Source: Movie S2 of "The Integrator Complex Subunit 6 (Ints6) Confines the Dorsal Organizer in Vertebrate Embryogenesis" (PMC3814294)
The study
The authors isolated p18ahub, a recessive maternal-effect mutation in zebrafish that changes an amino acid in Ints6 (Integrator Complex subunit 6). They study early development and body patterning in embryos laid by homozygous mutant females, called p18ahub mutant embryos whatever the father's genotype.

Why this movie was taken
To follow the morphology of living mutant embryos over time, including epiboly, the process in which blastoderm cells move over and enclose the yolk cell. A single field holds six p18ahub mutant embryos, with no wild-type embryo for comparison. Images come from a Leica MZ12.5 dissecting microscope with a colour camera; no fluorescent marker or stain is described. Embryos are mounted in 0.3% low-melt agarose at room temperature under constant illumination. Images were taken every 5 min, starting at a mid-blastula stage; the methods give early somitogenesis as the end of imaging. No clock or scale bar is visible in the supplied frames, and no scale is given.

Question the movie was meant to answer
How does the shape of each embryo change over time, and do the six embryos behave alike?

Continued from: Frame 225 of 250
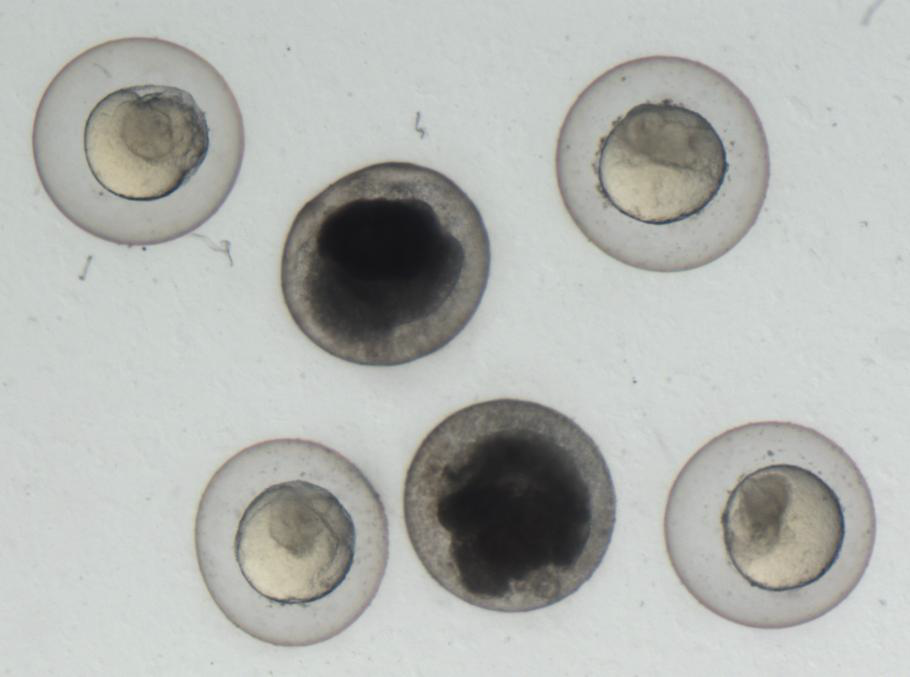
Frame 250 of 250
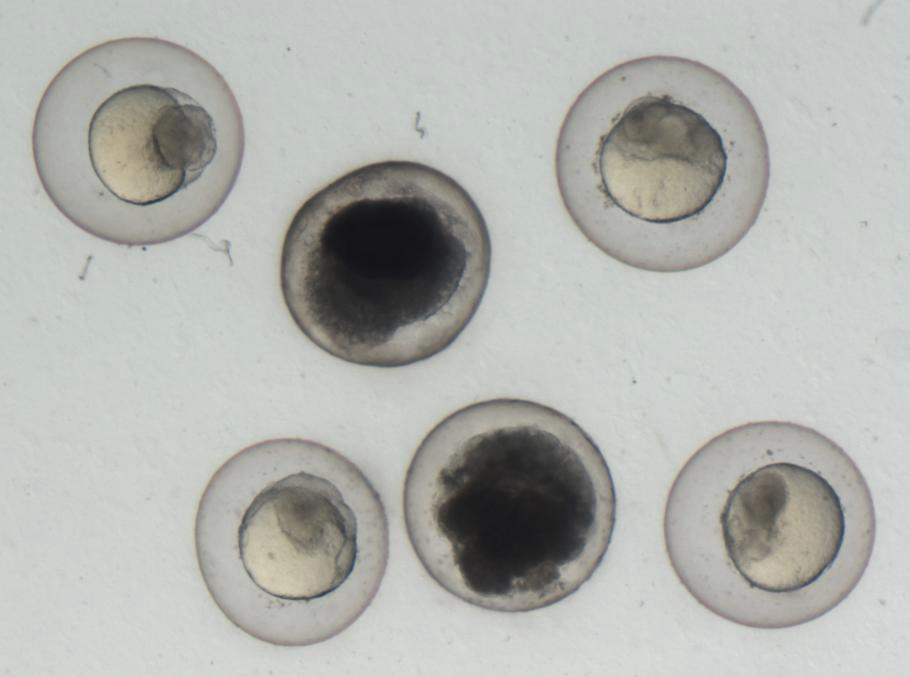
The four survivors end the movie with closed yolk cells and retracted blastoderms that never resume epiboly. In one, a roll over about an hour brings the clump into profile: a compact ball of cells projecting from the yolk inside a thin, translucent blister. In the embryo beside the second casualty, a similar clear layer lifts higher over the cells. Probably the enveloping layer still seals the surface and fluid collects beneath it, though simple detachment is possible. A third keeps a compact clump trailing a frayed patch of looser cells, and the fourth changes little.

In the second casualty, haze gathers into a denser band along one side of the perivitelline space, then collapses onto the clot, clearing the fluid by about 85–105 minutes. This supports precipitate aggregating and settling. The first casualty clears partly too, so its debris was not fully static.

After almost 21 hours no axis or somites are recognisable. All six are slow to begin epiboly, and five share constriction and retraction; two lysed, the first before epiboly was evident. In the companion movie, wild-type embryos enclose the yolk and form a body axis, while mutants there also elongate, constrict or burst. The failure therefore belongs to embryos of p18ahub mothers rather than to the imaging conditions, although neither movie alone shows that Ints6 is the cause.

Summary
Epiboly depends on the blastoderm thinning and spreading while the yolk syncytial layer draws its margin over the yolk cell. Maternal products start this programme, and here the mothers supplied altered Ints6. All six embryos began as high-capped blastulae and rounded into spheres, mostly within about 80 minutes. By about 5 h 20 min, doming was only starting in at least two. One embryo rolled as its cells apparently drew together, then lost its blastoderm and its yolk integrity by 6 h 25 min, before epiboly was evident. The other five spread slowly, passing mid-yolk by about 12 h as the yolk cells lengthened and some developed a waist or notch, probably through actomyosin constriction. Between then and about 14 h 35 min, all five blastoderms retracted toward the animal pole. One of these yolk cells turned granular, bulged and ruptured at about 15 h 15 min. Four embryos kept closed yolk cells to the end, almost 21 h, but never resumed epiboly or formed a recognisable axis or somites.

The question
The embryos share a course but not an outcome. All six compact normally in appearance and then start epiboly late (frames 1–65). One lyses early (frame 78). Five spread partway, elongate or constrict (frames 112–144), then retract (frame 176). Of these, one lyses (frames 183–193), while four persist with clumped cells on intact yolk (frame 250). Timing and form vary: notch or waist, smooth or ragged margin.

The movie answers clearly that epiboly fails in every embryo and that fates differ. It answers only partly how shape changes, because tilt and rolling hide margins. The companion movie supplies wild-type embryos: from a similar start they dome by about frame 30, have cells around almost the whole yolk outline by about frame 85 and show a head and tail bud by about frame 129. If the two movies share frame spacing and temperature, these mutants are slow as well as unable to finish. Mutants there also lyse early, elongate or constrict. The link to Ints6 itself needs genetic evidence, such as rescue, which neither movie gives.

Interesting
1. Blastoderms retract after passing mid-yolk (frames 144–176), so maintaining the spread may fail as well as starting it. The retraction is certain; its cause is not. Premature actomyosin constriction, as proposed for *betty boop* mutants (PMC2652113), weak adhesion or tissue death could explain it. Imaging labelled actin and myosin, with laser cuts at the margin or mild myosin inhibition, would test this.

2. Dark clumps advance toward the vegetal pole in three embryos but stay far down the yolk when the cells withdraw (frames 112–176), and in one embryo a thin film bridges the furrow as it forms. Deep cells may be separating from an enveloping-layer or syncytial-layer edge that stays in place. I am fairly sure of the behaviour, less so of the layers. Membrane, nuclear and cell-death labels would identify them.

3. A clear layer lifts over the retracted cells in two survivors (frame 250), perhaps an enveloping layer still sealed while fluid collects beneath. This is a tentative reading; detachment or dying cells could look similar. Enveloping-layer and tight-junction markers, plus a dye-exclusion test, would distinguish them.

